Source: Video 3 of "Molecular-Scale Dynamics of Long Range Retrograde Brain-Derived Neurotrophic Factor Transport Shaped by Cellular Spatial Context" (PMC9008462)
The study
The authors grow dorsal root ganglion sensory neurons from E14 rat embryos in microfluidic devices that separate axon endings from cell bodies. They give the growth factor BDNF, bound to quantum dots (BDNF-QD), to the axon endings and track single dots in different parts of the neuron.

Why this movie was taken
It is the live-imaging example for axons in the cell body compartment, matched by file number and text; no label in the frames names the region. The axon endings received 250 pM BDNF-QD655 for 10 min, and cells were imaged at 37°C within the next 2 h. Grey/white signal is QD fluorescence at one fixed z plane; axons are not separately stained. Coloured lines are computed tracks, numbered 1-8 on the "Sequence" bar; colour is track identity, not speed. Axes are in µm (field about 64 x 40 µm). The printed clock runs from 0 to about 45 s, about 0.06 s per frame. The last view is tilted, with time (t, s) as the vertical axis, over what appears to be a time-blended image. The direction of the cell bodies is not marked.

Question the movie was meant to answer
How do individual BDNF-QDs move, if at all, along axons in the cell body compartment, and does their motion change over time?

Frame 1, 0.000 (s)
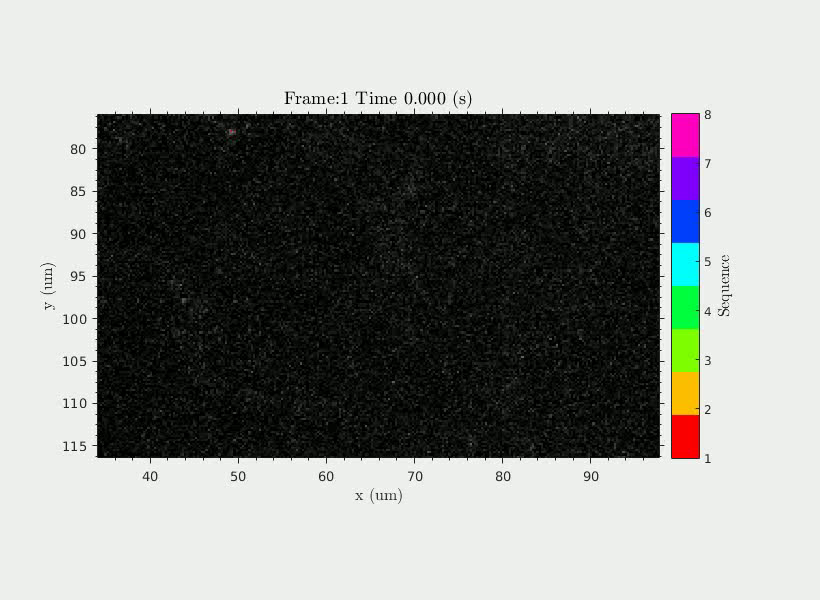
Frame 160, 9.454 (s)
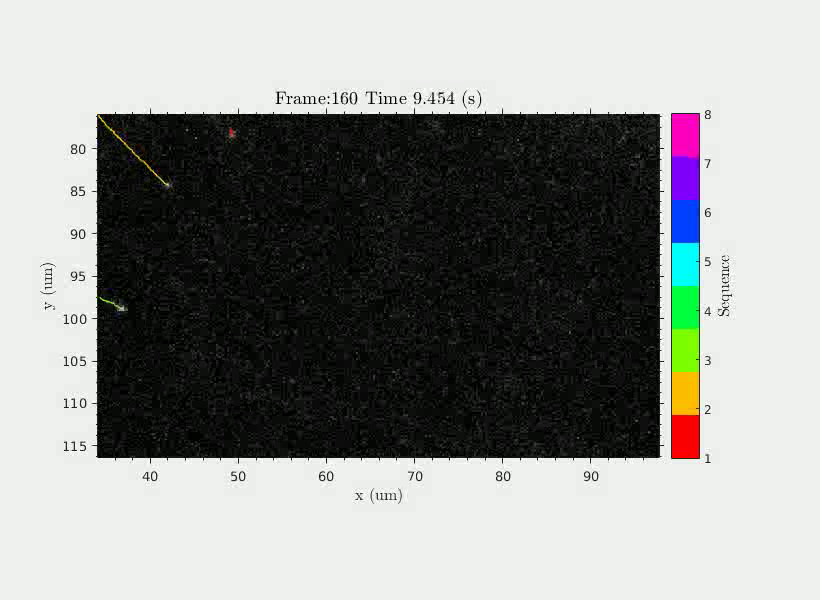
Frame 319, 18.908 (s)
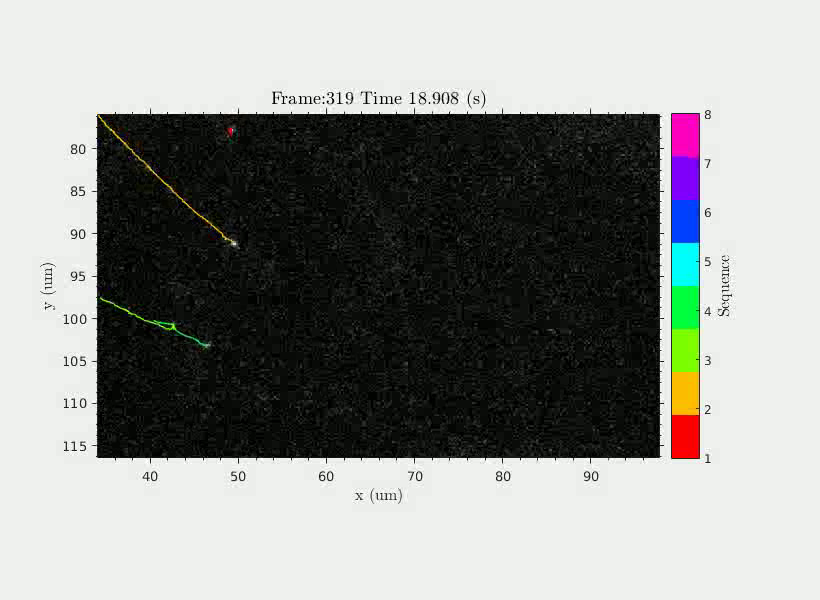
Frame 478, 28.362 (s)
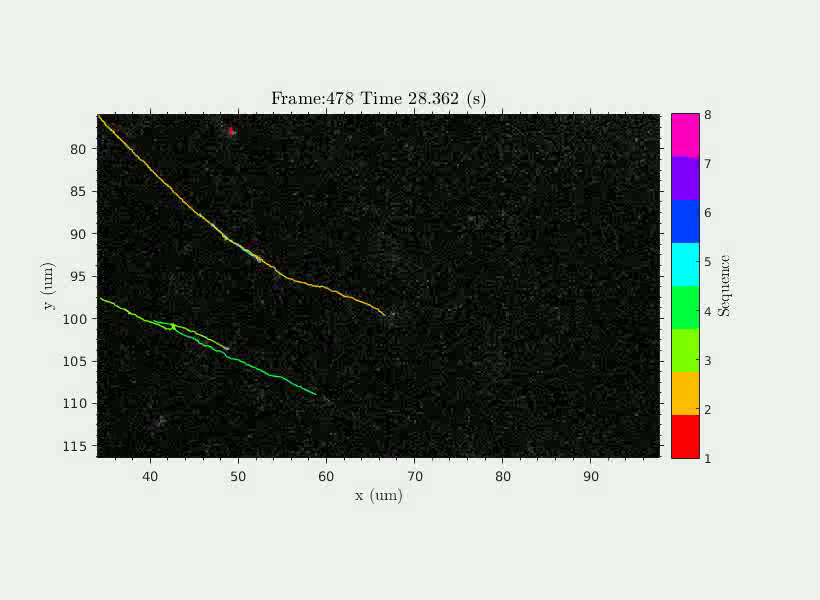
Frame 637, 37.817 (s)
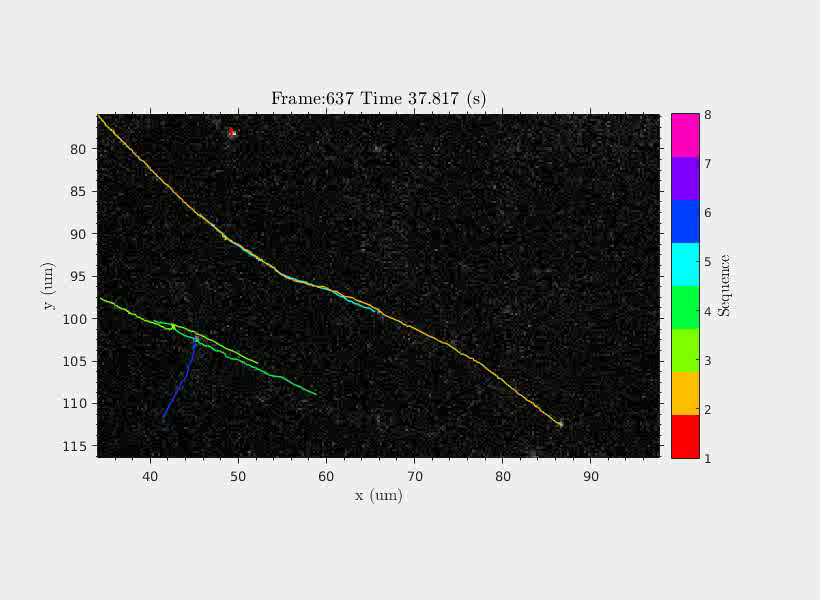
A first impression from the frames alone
A moving BDNF-QD cargo passes a stalled one, which later restarts on a line less than 1 µm away. Seen: the dimmer cargo nearly stops at about 14 s. The brighter one arrives at about 15.2 s at a little over 2 µm/s, and a bright spot leaves at nearly the same slope. A dim glow stays until about 25 s, then runs at about 2 µm/s on a parallel, slightly offset line. The track labels were probably exchanged at the meeting. Established: axons contain many parallel microtubules, so passing is physically possible. Inference: the stall belongs to that cargo's motors or tether, not to a blocked axon, and traffic may use separate lanes. Brief contact or exchange between two endosomes cannot be excluded. The long but fully reversible hold is unexplained.

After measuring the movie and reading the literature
One growth-factor package overtakes a stalled one
In one filmed event in a living nerve fibre, or in two fibres lying together, a bright growth-factor package slid past a dimmer stopped one about half a micrometre to its side, and the stopped one followed ten seconds later on almost the same route; the movie's track colours had been swapped between the two.

Neurons carry BDNF from axon tips to the cell body in endosomes that run and pause. If a pause meant a blocked axon, followers should stop too. One meeting in this movie bears on that, but there is no membrane or microtubule stain, so whether both cargoes share an axon cannot be tested.

What is seen: a bright cargo pauses at x 37.7 µm and restarts at about 13 s. A dimmer one ahead stops at x 42.7 at about 14 s. The bright one passes it at 15.2 s with little change of speed; the dim one stays until 25.3 s, then follows. Either side of the meeting two spots are visible at once, 0.5-0.6 µm apart, and the stalled spot does not move. The spot that leaves matches the bright cargo in brightness and not the dim one, and the drawn lines step across to each other there. The tracker exchanged labels, as the first reader proposed.

The two routes lie 0.6-0.8 µm apart between about x 40 and 54 and nearly rejoin beyond. Drift is too small to explain this. Separate microtubule lanes in one axon, or two neurites lying together, both fit. Tracks 2 and 5, elsewhere, differ by up to 0.6 µm vertically on a shared route, so such an offset alone does not prove separate neurites or lanes.

What went against the reading: the dim cargo lost brightness over the meeting, 63 to 38, so contact or loss of a dot is not excluded, though the bright one gained nothing and quantum dots blink. The dim cargo seems to emerge from beside the paused bright one at about 11 s, as if each had overtaken the other; but trailing signals occur behind lone cargoes too (10 of 44 frames; 4 of 19), so this is not secure. No clean repeat was found in three other movies; Video 2 has a looser one with a defocused cargo, and Videos 5 and 6 give no proper test.

The cause of the stall is untested. Its length is not anomalous: the paper plots proximal pauses up to about 12 s. The paper reports pauses and pairs and warns of identity switches for Video 6, not this event. Passing of obstacles by vesicles is known, nearest opened PMC5482975; a closer paper could not be opened. What is left is one well-resolved case, and a caution that pause statistics from such tracks can mix two cargoes.

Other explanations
1. Two apposed neurites that separate near x 40 and rejoin near 54: fits as well as lanes in one axon; about 40-45%.
2. Labels right, that is, the dim cargo left and the bright one stayed: brightness goes against it (dim before vs leaving p=0.0006; bright before vs staying p=3e-8), and the staying spot does not move while the other goes by. Under 5%.
3. Contact, push or exchange of a QD: the spots merge for about one kept frame. For it: the dim spot dimmed, 63 to 38 (p=0.014). Against it: the bright spot did not gain (126 to 110). Blinking or defocus explains the dimming. About 5-10%.
4. Drift or bending faking two lines: both spots are offset at one instant, and drift is at most about 0.35 µm. Under 5%.

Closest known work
Nearest opened: PMC5482975 (passages): endolysosomes carrying microspheres get past other vesicles by off-axis motion along microtubules (six cases described). Same: a moving cargo passes a vesicle obstacle. Left as new here: BDNF cargoes in a living sensory neurite, and the passed cargo later restarts. Differs: microtubules were imaged there, not here.
PMC6823667 (opened, passages): review; stationary cargoes impede traffic and motors may switch microtubule.
PMC10645962 (opened, passages): cargo traffic jams and ways round them in cells.
PMC4695265 (Che, Chowdary, Cui 2016, 'Cargos slow down when crossing stationary organelles'): could not be opened; by title, probably the closest, and would remove most of the novelty.
PMC7873188 (abstract only): pausing at microtubule ends.

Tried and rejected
Kymographs through the drawn lines were unusable, replaced by off-line pixels. The first overtaking (dim behind bright before 10.5 s) was tested: trailing signal in 5 of 11 frames, but also in 4 of 19 frames behind the bright cargo later and 10 of 44 behind the lone track 2; not secure. The drift reading in a check missed the spot and was redone in a check.

